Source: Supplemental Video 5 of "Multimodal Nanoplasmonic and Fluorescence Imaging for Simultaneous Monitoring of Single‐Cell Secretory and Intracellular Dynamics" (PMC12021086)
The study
The authors build a microscope that images antibody secretion around single living cells with a label-free gold nanohole sensor, while also imaging the inside of the same cells by fluorescence and bright field.

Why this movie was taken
It is one channel of a set recorded on one B2A2 cell (rat hybridoma line secreting IgM), alone in an open-top microwell on the sensor. The cell was stained beforehand with ATP-Red 1, a dye reporting ATP, used as an indicator of metabolic activity (red); nucleus and Golgi dyes are in other channels, not shown here. The video has no descriptive caption; the channel is inferred from the text order and the red colour. The solid white line is the cell boundary, segmented from bright-field images; signal outside it is set to zero. The dashed circle is not explained, but probably marks the microwell (wells are 150 µm wide). One frame every 15 min, 0 to 360 min, clock printed; 40X water-dipping objective, 37 °C. No scale bar.

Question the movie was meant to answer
Where in the cell is the ATP dye signal, and how does it behave over the recording?

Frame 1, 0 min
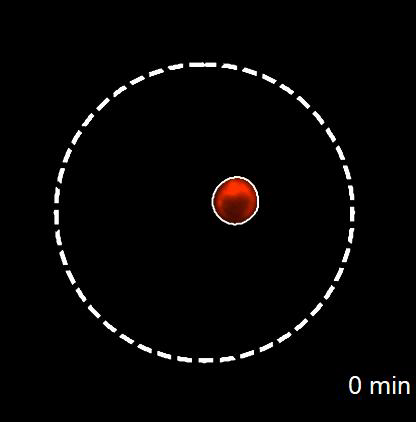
The system is a single B2A2 hybridoma cell, an antibody factory that makes IgM, alone on the sensor in what is probably its microwell. Such a cell folds and assembles IgM chains into large polymers in the endoplasmic reticulum, passes them through the Golgi and releases them by exocytosis. Translation, chaperone cycling and vesicle traffic all consume ATP, supplied by mitochondria and glycolysis. ATP-Red reports that energy supply only relatively. The probe was introduced for mitochondrial ATP, but in MDCK kidney cells it spread through mitochondrial and non-mitochondrial regions without enrichment in either [PMC13615503], so its pattern reflects both ATP and where cytoplasm and dye lie. The recording asks whether this supply holds its level and place over six hours.

At the start the cell is round, as expected of an unspread, non-adherent lymphoid cell, and about 23 µm across if the dashed circle is the 150 µm well. Its ATP dye signal is polarised: strongest in a broad cap, continuing as a weaker rim around a dim, rounded region displaced to the other side. The matching nuclear channel puts the nucleus over that dim region, and the Golgi dye is strongest in the cap. The cell therefore has the off-centre nucleus and Golgi-rich cytoplasmic pole of an antibody-secreting cell; mitochondria are probably in the cap too, but are not marked. The brightest part of the cap is at the display limit, so its starting strength is understated, and cell thickness could add to the contrast.

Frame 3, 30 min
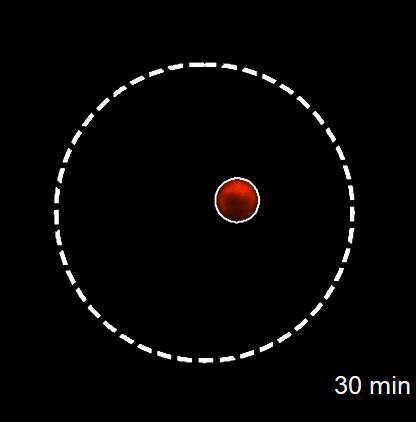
The cell keeps the polarised layout of its ATP dye signal for the first half hour, so its dye-rich, Golgi-containing pole and its off-centre nucleus stay in place rather than being rebuilt. The strongest signal still lies in the same cap, and the nucleus still sits opposite. The whole cell has become weaker in steps, losing about 16% of its mean signal by 30 min. The nuclear side loses at least as large a share as the cap, so the polarity is not softening.

This need not mean that energy is running out. In active mammalian cells the ATP pool typically turns over within minutes or less, so its level reflects the balance of production and use. The Golgi dye, which does not report ATP, loses a similar share (about 14%) over the same half hour. That favours a cause common to both dyes, such as bleaching or loss of dye after staining, although a small drop in ATP is possible.

The cell stays round and nearly in place. Its outline is about 5% narrower, too close to segmentation error to call shrinkage; shrinkage alone would concentrate the dye, not dim it.

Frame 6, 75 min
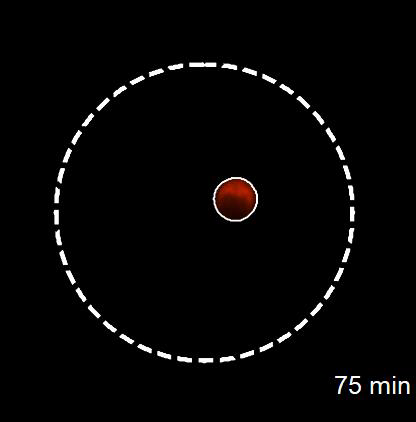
The cell keeps its ATP dye signal polarised while losing more of it, and the loss is uneven. The cap weakens progressively through 45, 60 and 75 min, by about 20 to 30%, but still holds the strongest signal. The thinner rim around the nucleus on the far side loses about 40%, leaving the nuclear region almost bordering the cell edge.

Uniform bleaching or dye leakage would scale every part down together, so either could explain the overall decline but not easily the extra loss at the rim. The matching nuclear channel offers a reason: the nucleus shifts by somewhat under a micrometre toward that far edge, displacing or hiding the thin layer of cytoplasm there. A slight tilt of this unanchored cell would do this, as would a small movement of the nucleus inside it. Dye-rich cytoplasm could also have drawn into the cap, but the cap does not brighten to support this.

The cell stays round, almost unchanged in width and nearly in place, with no blebbing or swelling to suggest energy collapse. Falling ATP remains possible but unproven.

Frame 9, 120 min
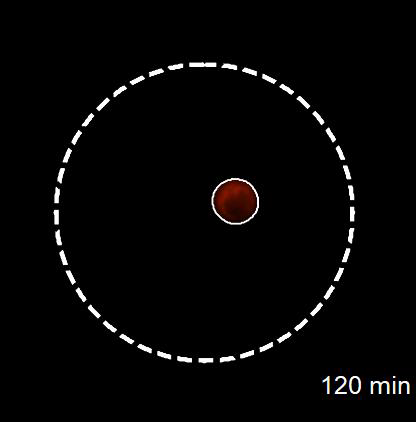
The cell starts to turn in place, carrying its dye-rich pole and its nucleus around together. At 90 min the cap still dominates. By 105 min the ATP dye signal begins to reach down one flank, and by 120 min it forms a weaker crescent about 30 to 40° further round, while the opposite flank has faded and the nucleus sits nearer the cell centre.

Bleaching or leakage could dim the cell but would not move its brightest side. In the matching channels the nucleus swings about 35° and the Golgi about 25° the same way, so nucleus, Golgi and surrounding cytoplasm move as one unit, rather than mitochondria travelling on their own. The nucleus coming nearer the centre suggests some tilt as well. Rotation of the whole unanchored cell is the simplest cause; without a surface mark, rotation of the contents inside a still membrane is not excluded.

The signal also drops further. The outline widens about 5%, roughly regaining its starting width, so this may be mild swelling or segmentation error. Spreading the same dye over about 11% more area would explain only part of the roughly 23% fall in mean signal. A real fall in ATP remains possible, but the cell stays round and shows no blebs.

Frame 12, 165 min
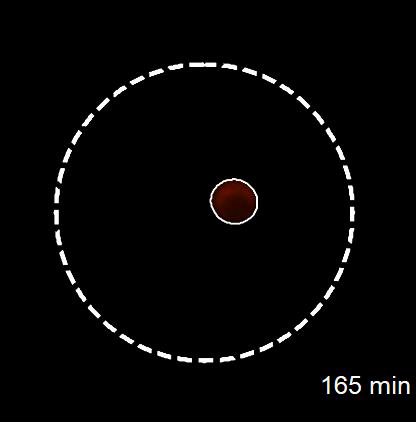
The cell turns further and then swings back, while continuing to lose ATP dye signal. Between 120 and 135 min the crescent moves about 30° further along the same flank; by 150 min it has begun to return, and by 165 min it lies slightly behind its 120-min position, with faint signal again on the opposite flank. The matching channels show the nucleus and Golgi swinging out and back with it. This is a rocking of the whole polarised unit, not a fixed layout or mitochondria moving alone.

The mean signal falls by about a quarter, most sharply between 135 and 150 min, and the arc fades more than the nuclear side, flattening their contrast. The Golgi dye loses about the same share over these 45 min, which again favours bleaching or dye loss over a cause specific to ATP, though lower ATP is not excluded. If some dye is held in mitochondria, a lower membrane potential could release it, but the rest of the cell does not brighten to show it spreading.

The outline holds its 120-min width, so further dilution by swelling cannot explain this fading. The cell remains round and unblebbed, with no sign of gross injury.

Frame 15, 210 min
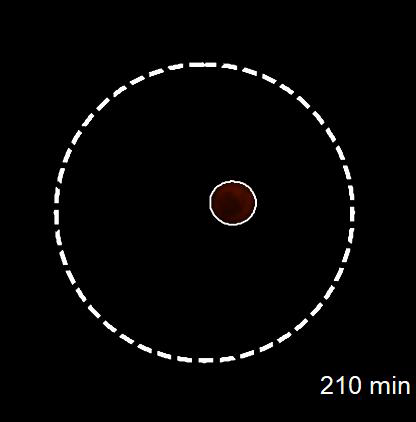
The cell keeps turning in the same sense as its last swing, while its ATP dye signal fades only slightly. At 165 min the arc favoured one flank. By 180 min it spreads more evenly over both, and by 210 min it leans toward the opposite flank, about 45° further round. It remains a broad arc: weak signal continues around the nucleus, but the weakest side still has only about half the strength of the strongest.

The matching channels show the nucleus and Golgi turning 50 to 60° the same way over these 45 min, while the outline moves only about 1 µm. The cell therefore seems to spin in place rather than roll across the sensor. The nucleus stays off-centre throughout, so the internal asymmetry is carried round rather than lost. Faint signal on the side that had been dark shows that its earlier dimness depended partly on which part of the cell lay there, rather than on permanent local loss of dye or ATP.

The mean signal falls only about 10%. The nuclear region does not brighten, so there is no sign of dye spreading out of its compartments. The cell stays round and almost unchanged in size, with no visible sign of energy collapse.

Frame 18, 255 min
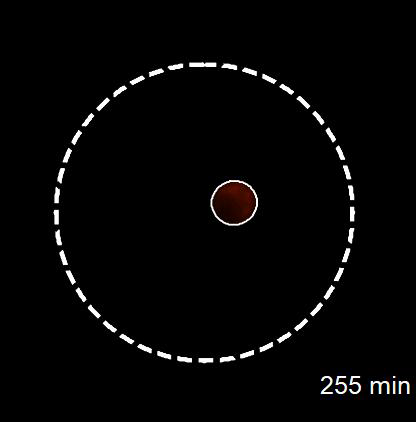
The cell regains a clear polarity in its ATP dye signal, so the dye-rich cytoplasm is still grouped on one side of the nucleus rather than spread through the cell. At 225 min the signal is still a weak arc, about twice as strong on one side as on the other. By 240 min it gathers along one flank, and by 255 min it forms a broad crescent there, roughly three times stronger than the far side, where the nucleus lies close to the edge.

The crescent changes direction by only about 10° over these 45 min, and in the matching channel the nucleus swings back about 20° and moves slightly outward. The turning has therefore paused, and a small tilt of the cell best explains the sharper contrast. Its return argues against a general release of dye from mitochondria, although focus could contribute.

The mean signal is almost unchanged, and the strongest signal is up to 10% brighter, while the Golgi dye keeps falling by roughly a tenth. ATP may be steady, or the remaining ATP dye may be better retained or close to a background floor. The outline stays round and unchanged in size, without blebs.

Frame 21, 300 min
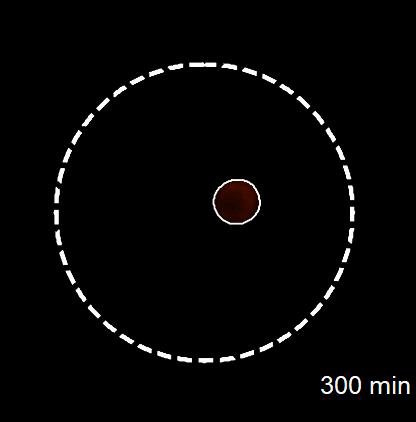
The cell keeps its ATP dye signal grouped on the same flank, but the polarity weakens again. At 270 min the crescent is nearly unchanged. By 285 min it has faded and faint signal borders the opposite edge, and at 300 min only a weak crescent is left, less than twice as strong as the far side.

The outline moves only about 1 to 1.5 µm and stays on the same scale, so the cell has not travelled or swollen enough to explain this. The matching channel keeps the nucleus off-centre throughout, turning about 20° between 285 and 300 min, so the layout of nucleus and dye-rich pole persists behind the flatter pattern. A small tilt fits, as does slight defocus, which would blur the crescent into its surroundings.

The crescent fades by about a fifth, but the mean over the whole cell holds within a few percent from 255 to 285 min before dropping about 8% at 300 min. Part of the fading is therefore redistribution in the view rather than loss of dye or ATP, and the steady whole-cell level seen at 255 min lasted at least another half hour. Bleaching, leakage and falling ATP remain unseparated for the final drop. The cell is still round and unblebbed, which argues against gross injury but does not show that ATP is steady.

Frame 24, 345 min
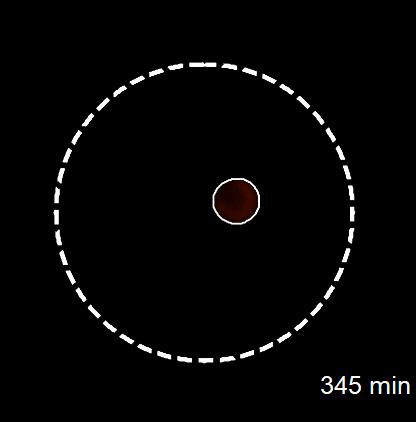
The cell turns again, and its ATP dye signal swings partway round the periphery as the polarity sharpens. At 315 min the signal favours one flank. By 330 min it extends along the neighbouring edge, and by 345 min it forms a crescent there, some 60 to 70° from its 300-min position, while the nucleus has travelled round on the opposite side.

The matching channels show the nucleus turning about 50° and the Golgi about 45° in the same direction. Nucleus, Golgi and dye-rich cytoplasm thus move as one polarised unit, which fits the whole unanchored cell turning in place more simply than mitochondria moving separately. The nucleus keeps its distance from the cell centre, so this is mainly a spin in the plane of view rather than a tilt. Rotation of the contents within a still membrane would look the same. The outline is briefly a little oval, then round again, with no net growth or travel.

The darkest side darkens further while the crescent fades by only about a tenth, so the flat pattern at 300 min was probably not dye spreading through the cell. Slow bleaching, leakage and lower ATP remain unseparated.

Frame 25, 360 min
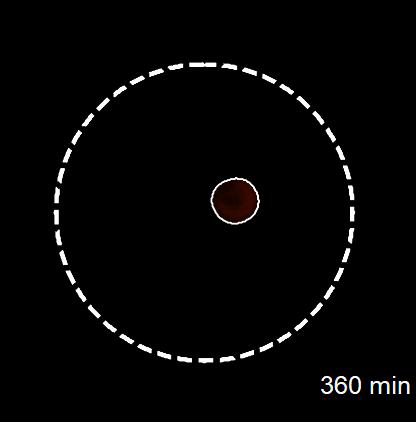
The cell ends the recording with its ATP dye signal still grouped on the flank it held at 345 min, opposite the nucleus. The signal is about 5% weaker and the layout has hardly turned. The outline is a few percent wider and less regular, with a tiny point on one edge, but this is within segmentation error and is not evidence of blebbing.

Over six hours the signal stays mainly in the cytoplasm beside the off-centre nucleus. It changes sides because nucleus, Golgi and dye-rich cytoplasm turn together: about 70° one way between 60 and 135 min, then back past the start with a pause, ending roughly 95 to 105° from where it began. The mean signal falls to about a quarter, mostly in the first 165 min, then nearly levels until 285 min before falling again. The Golgi dye fades to about a fifth, so bleaching or loss of dyes loaded once probably accounts for much of the decline, without excluding lower ATP.

The matching sensor recording shows IgM signal still accumulating around the cell through most of the last hour. Together with the intact, round outline, this argues against energy collapse. An ATP-independent mitochondrial dye and a varied exposure schedule would help separate the causes.

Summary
A B2A2 hybridoma cell spends ATP folding, assembling and exporting IgM, and mitochondria and glycolysis replace it. ATP-Red reports on that supply, but its signal also depends on dye content. In MDCK cells it lies both in and outside mitochondria [PMC13615503].

At 0 min the cell is polarised: a strong cap of dye signal, where the Golgi dye is also strongest, lies beside the off-centre nucleus. By 75 min the whole cell has weakened, most of all the thin rim beyond the nucleus. The bright side then swings about 70° one way from 60 to 135 min and roughly 90° back by 225 min. It pauses, with its contrast rising at 255 min and softening at 300 min, then turns a further 60 to 70° by 345 min. The matching channels show nucleus and Golgi turning with it. The mean signal falls to about 37% by 165 min, nearly levels until 285 min, and ends near 25%, while the cell stays round, near its starting size and almost in place.

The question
The movie answers the question partly. The location is clear: the ATP dye signal lies mostly in the cytoplasm on one side of the nucleus, as 0, 75 and 255 min show best. The nuclear channel confirms that the dim region is the nucleus. How much of the signal is mitochondrial remains unknown.

The behaviour is also clear as signal: a strong early decline, a near-plateau from 165 to 285 min, a further late fall, and a bright side that turns with the cell's contents. Its meaning for ATP is not resolved, because bleaching, dye leakage and focus are not separated from metabolism, and the earliest cap signal is at the display limit. The outline mask also hides any dye outside the cell.

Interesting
First, the cell's contents turn while the cell hardly travels. The directions of the ATP signal and nucleus follow each other closely through every swing, with the Golgi a little more loosely, so one polarised unit rotates, mostly in the plane of view. I am confident about this shared turning, less about whether the membrane turns too. A surface mark, such as a bound bead, would test it. The sensor's IgM halo does not clearly follow the turns.

Second, polarity survives the flatter patterns at 210 and 300 min, with the nucleus off-centre throughout. The cell keeps a lasting asymmetry, nucleus on one side and Golgi-rich cytoplasm on the other, as in plasma cells. I am confident about this, but not about where the mitochondria are. Co-staining mitochondria and ER would test it.

Third, the fading probably reflects dye loss more than energy failure. The Golgi dye fades to about a fifth over the same time, and the sensor shows IgM still accumulating late in the recording. In viable cells, metabolic perturbations mostly changed ATP-Red by only about 10 to 50% [PMC13615503]. Against a purely shared cause, the ATP signal levels from 165 to 285 min while the Golgi dye keeps falling. My confidence is moderate. Varying the exposure schedule would reveal bleaching, and a ratiometric ATP sensor, with oligomycin plus 2-deoxyglucose as a low-ATP control, would test ATP itself.

